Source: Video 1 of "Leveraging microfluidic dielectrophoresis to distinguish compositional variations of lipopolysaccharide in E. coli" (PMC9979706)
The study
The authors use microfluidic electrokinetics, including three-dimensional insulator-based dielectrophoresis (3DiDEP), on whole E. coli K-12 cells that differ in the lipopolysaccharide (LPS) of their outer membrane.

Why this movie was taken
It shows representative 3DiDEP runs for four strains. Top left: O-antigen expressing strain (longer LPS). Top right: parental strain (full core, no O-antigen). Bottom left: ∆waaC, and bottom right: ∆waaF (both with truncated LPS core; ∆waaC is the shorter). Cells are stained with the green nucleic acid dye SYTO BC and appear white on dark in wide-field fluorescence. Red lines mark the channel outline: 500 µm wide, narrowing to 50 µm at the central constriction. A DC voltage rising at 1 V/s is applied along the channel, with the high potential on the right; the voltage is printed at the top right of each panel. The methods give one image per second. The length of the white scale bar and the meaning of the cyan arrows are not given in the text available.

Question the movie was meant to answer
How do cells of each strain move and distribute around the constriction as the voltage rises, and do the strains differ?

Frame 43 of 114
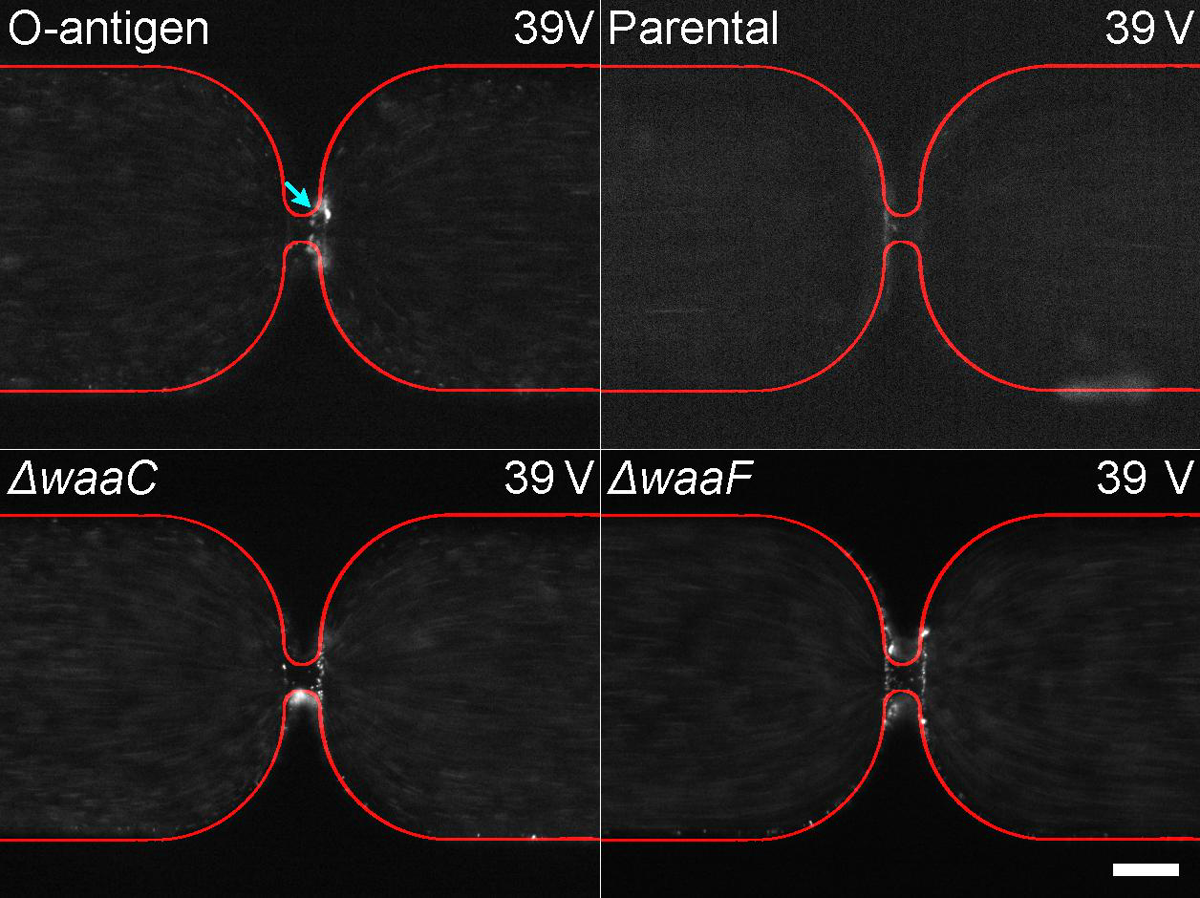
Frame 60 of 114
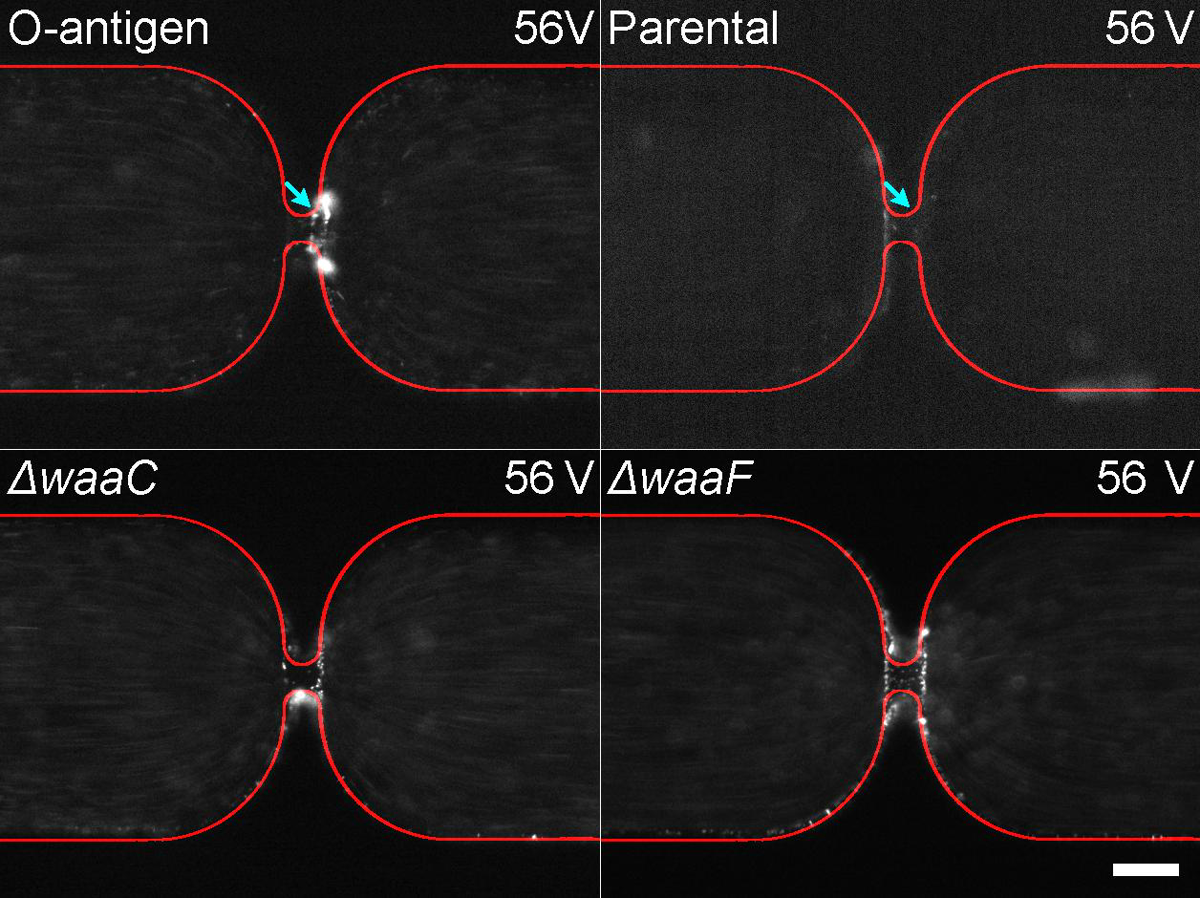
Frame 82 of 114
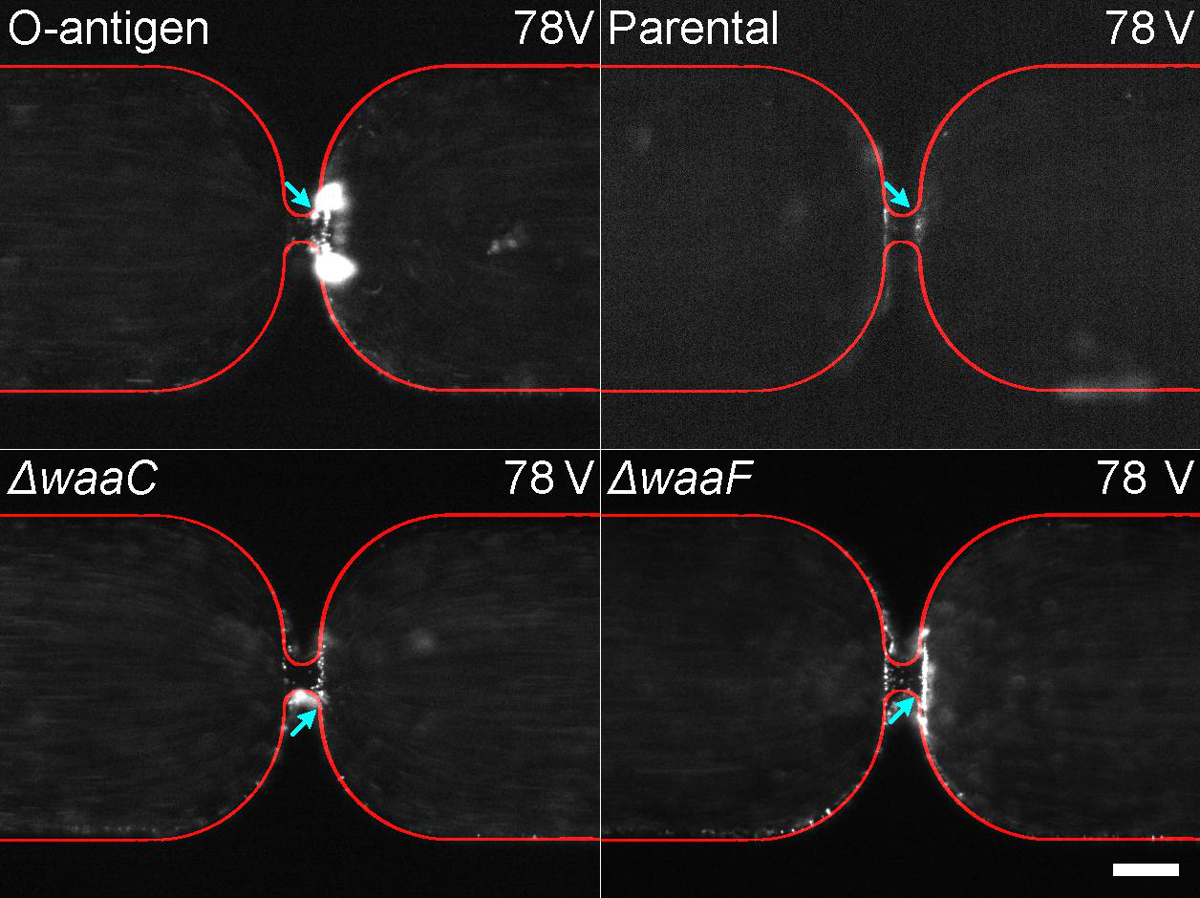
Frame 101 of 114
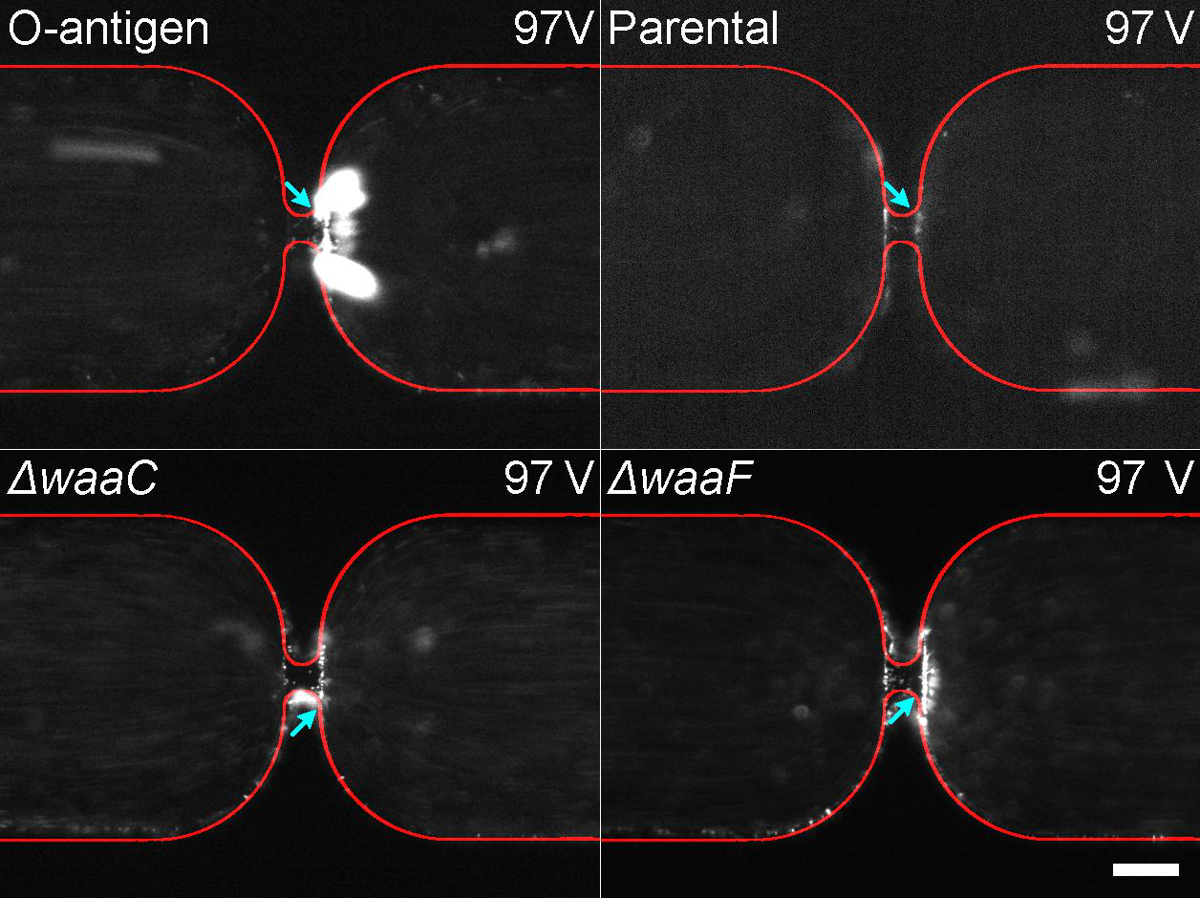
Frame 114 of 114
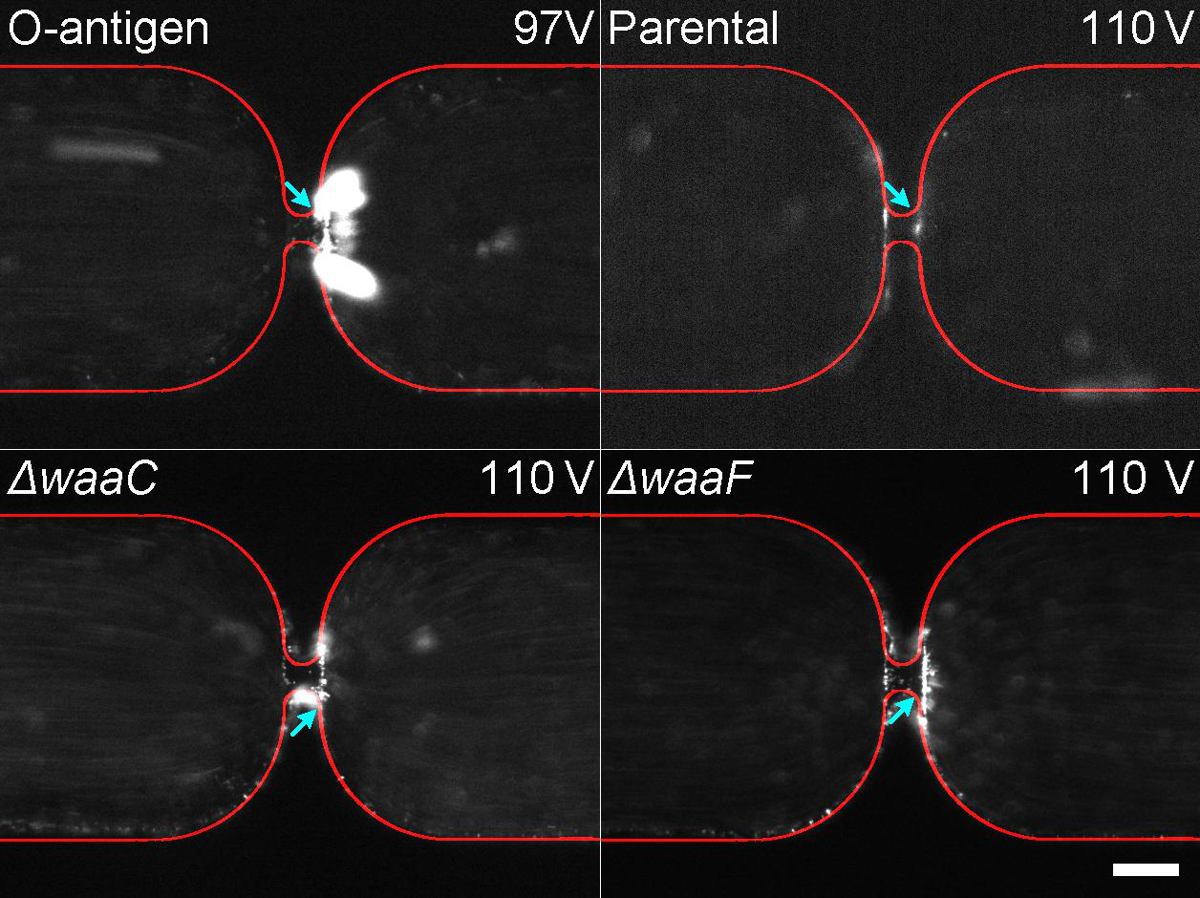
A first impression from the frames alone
The halted O-antigen clump appears to move back toward the constriction just as the run ends. Seen: the clump creeps outward from its first appearance at 69 V and stands nearly still in the sampled frames from 80 to 93 V. In the 97 V frame it lies closer to the throat, by very roughly 30 µm on the channel-width scale, and looks more compact. A long upstream streak appears at 97 V, the lower lobe is longer, and the panel then freezes. Inference: negative cells should be pulled the other way, so a backward step suggests a flow jolt, a change in electroosmotic or electrothermal flow, recoil of a tether, or replacement by a different clump. The first two would also mean the 160 µm streak may not be a clean electrophoretic speed, which would weaken note 9. Dielectrophoresis seems unlikely so far from the field maximum.

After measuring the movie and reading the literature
A stalled bacterial clump jumps back 24 micrometres
One clump of stained bacteria that had almost stopped beyond a narrow gap shifted about 24 micrometres back toward the gap within one second and blurred, which may be a weak hold giving way or a local change of flow, but a single event cannot tell which.

Bacteria driven through a narrow gap usually pass on or collect at its edges. In the O-antigen run one clump passes at about 69-70 V, slows, and by 86-93 V is nearly still in the exit chamber. The first reader, seeing sampled frames, placed a backward step at 97 V. The step is real but earlier: between 93 and 94 V the clump shifts 23-25 µm toward the gap, by three measures, then drifts about 6 µm more. This is one step, in one clump, in one run.

It is not a camera shift, since fixed landmarks move 0.1 px or less. It is the same clump: knot spacing and total light persist, and a shifted, blurred copy of the earlier image matches the later ones. The blur affects both axes, begins one frame before the step, and spares the gap. A change of depth is the likely reading, though fits to a single knot do not show it clearly.

The cause is untested. A weak hold giving way is my first choice, at about 40%. The clump creeps while another object upstream streaks 135-150 µm in one exposure, and it had slipped 4 px outward earlier. Nine of nine slow blobs in the other panels stay in place, so held material is common. But none of the nine steps back, a freed clump should be carried away from the gap, and my idea of a pinned tail speck failed.

A local flow change is nearly as likely, about 30%. The lower corner deposit lengthens faster in frames 99-101 and the upper one stalls. At the step itself, however, the deposit and the bridge of cells show nothing unusual. A channel-wide jolt left no trace in five regions, using measures too noisy to exclude a brief pulse. No tether is visible.

The streak appears only in the last live frame, three frames after the step; everything later is a copied still. Nothing measured links it to the step, so the step neither supports nor undermines its speed.

The source passages and Figures 1-3 do not show the event. Intermittent creep and recoil of bacterial aggregates under flow (PMC4997318) and flow circulation at constrictions (PMC8581963, PMC5589950) are known. What remains is one confirmed movement, of a known kind and with no proven cause.

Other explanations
1. Local change of flow as the corner deposits grow, with the clump near a balance point: about 30%. For: slow approach to a plateau, then a new plateau; lower lobe lengthens faster in frames 99-101 and upper lobe stalls. Against: at frame 98 itself the lobe advance is ordinary; the bridge grows smoothly; transient cell signal between lobes and clump is unremarkable (z 0.4).
2. Brief pressure or flow jolt: about 12%. For: one abrupt step. Against: frame 98 transient signal is within normal range in all 5 regions (z -1.6 to 0.4) and in streak correlation. These measures are noisy and could miss a pulse shorter than a frame.
3. Elastic recoil to a tether: about 10%. For: direction; bacterial streamers recoil. Against: no tether visible at high gain; no reason for release of load.
4. Replacement by another clump: under 2%.
5. Stage shift or splice: under 1% (frame 97-98 difference 4.75 against usual 4.3-4.6).
Remaining few per cent: unknown. Dielectrophoresis alone unlikely, roughly 300 µm from the throat for a 1 V rise (inference, field not computed).

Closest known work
Nearest in behaviour: PMC4997318 (passages opened). Bacterial streamers under steady flow creep, pause, resume suddenly by local rearrangement, and recoil when flow stops. Same: bacterial aggregate, intermittent motion. Differs: pressure-driven flow, attached filaments; here electric field and a compact clump.
PMC8581963 (passages opened): AC electroosmotic vortices at insulating constrictions, mistakable for dielectrophoresis. Same: constriction, non-DEP holding. Differs: AC, beads, steady flow.
PMC5589950 (passages opened): vortex near a convergent-divergent constriction, electrothermal effect suggested. Differs: AC+DC, beads.
PMC8708253 (passages opened): beads circulate near a micropore, leave focus, then stop on the film. Same: motion in depth then arrest. Differs: geometry.
Wang et al. 2017, the authors' own study of nonlinear flow in this device type, is cited by the source but was not found in the search, so not opened.
Left as new: only this one reversal in one clump. Nine searches were at most eight distinct calls and found no match.

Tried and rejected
Rejected: stage shift; another clump; global refocus; pinned tail speck; sudden bridge closure. Not detected but not excluded: whole-channel jolt. Absent: same step in 9 other blobs. Inconclusive: single-knot width fits, several failed. Method failure: streak finder missed the wide frame-101 streak, so its negatives are unused.

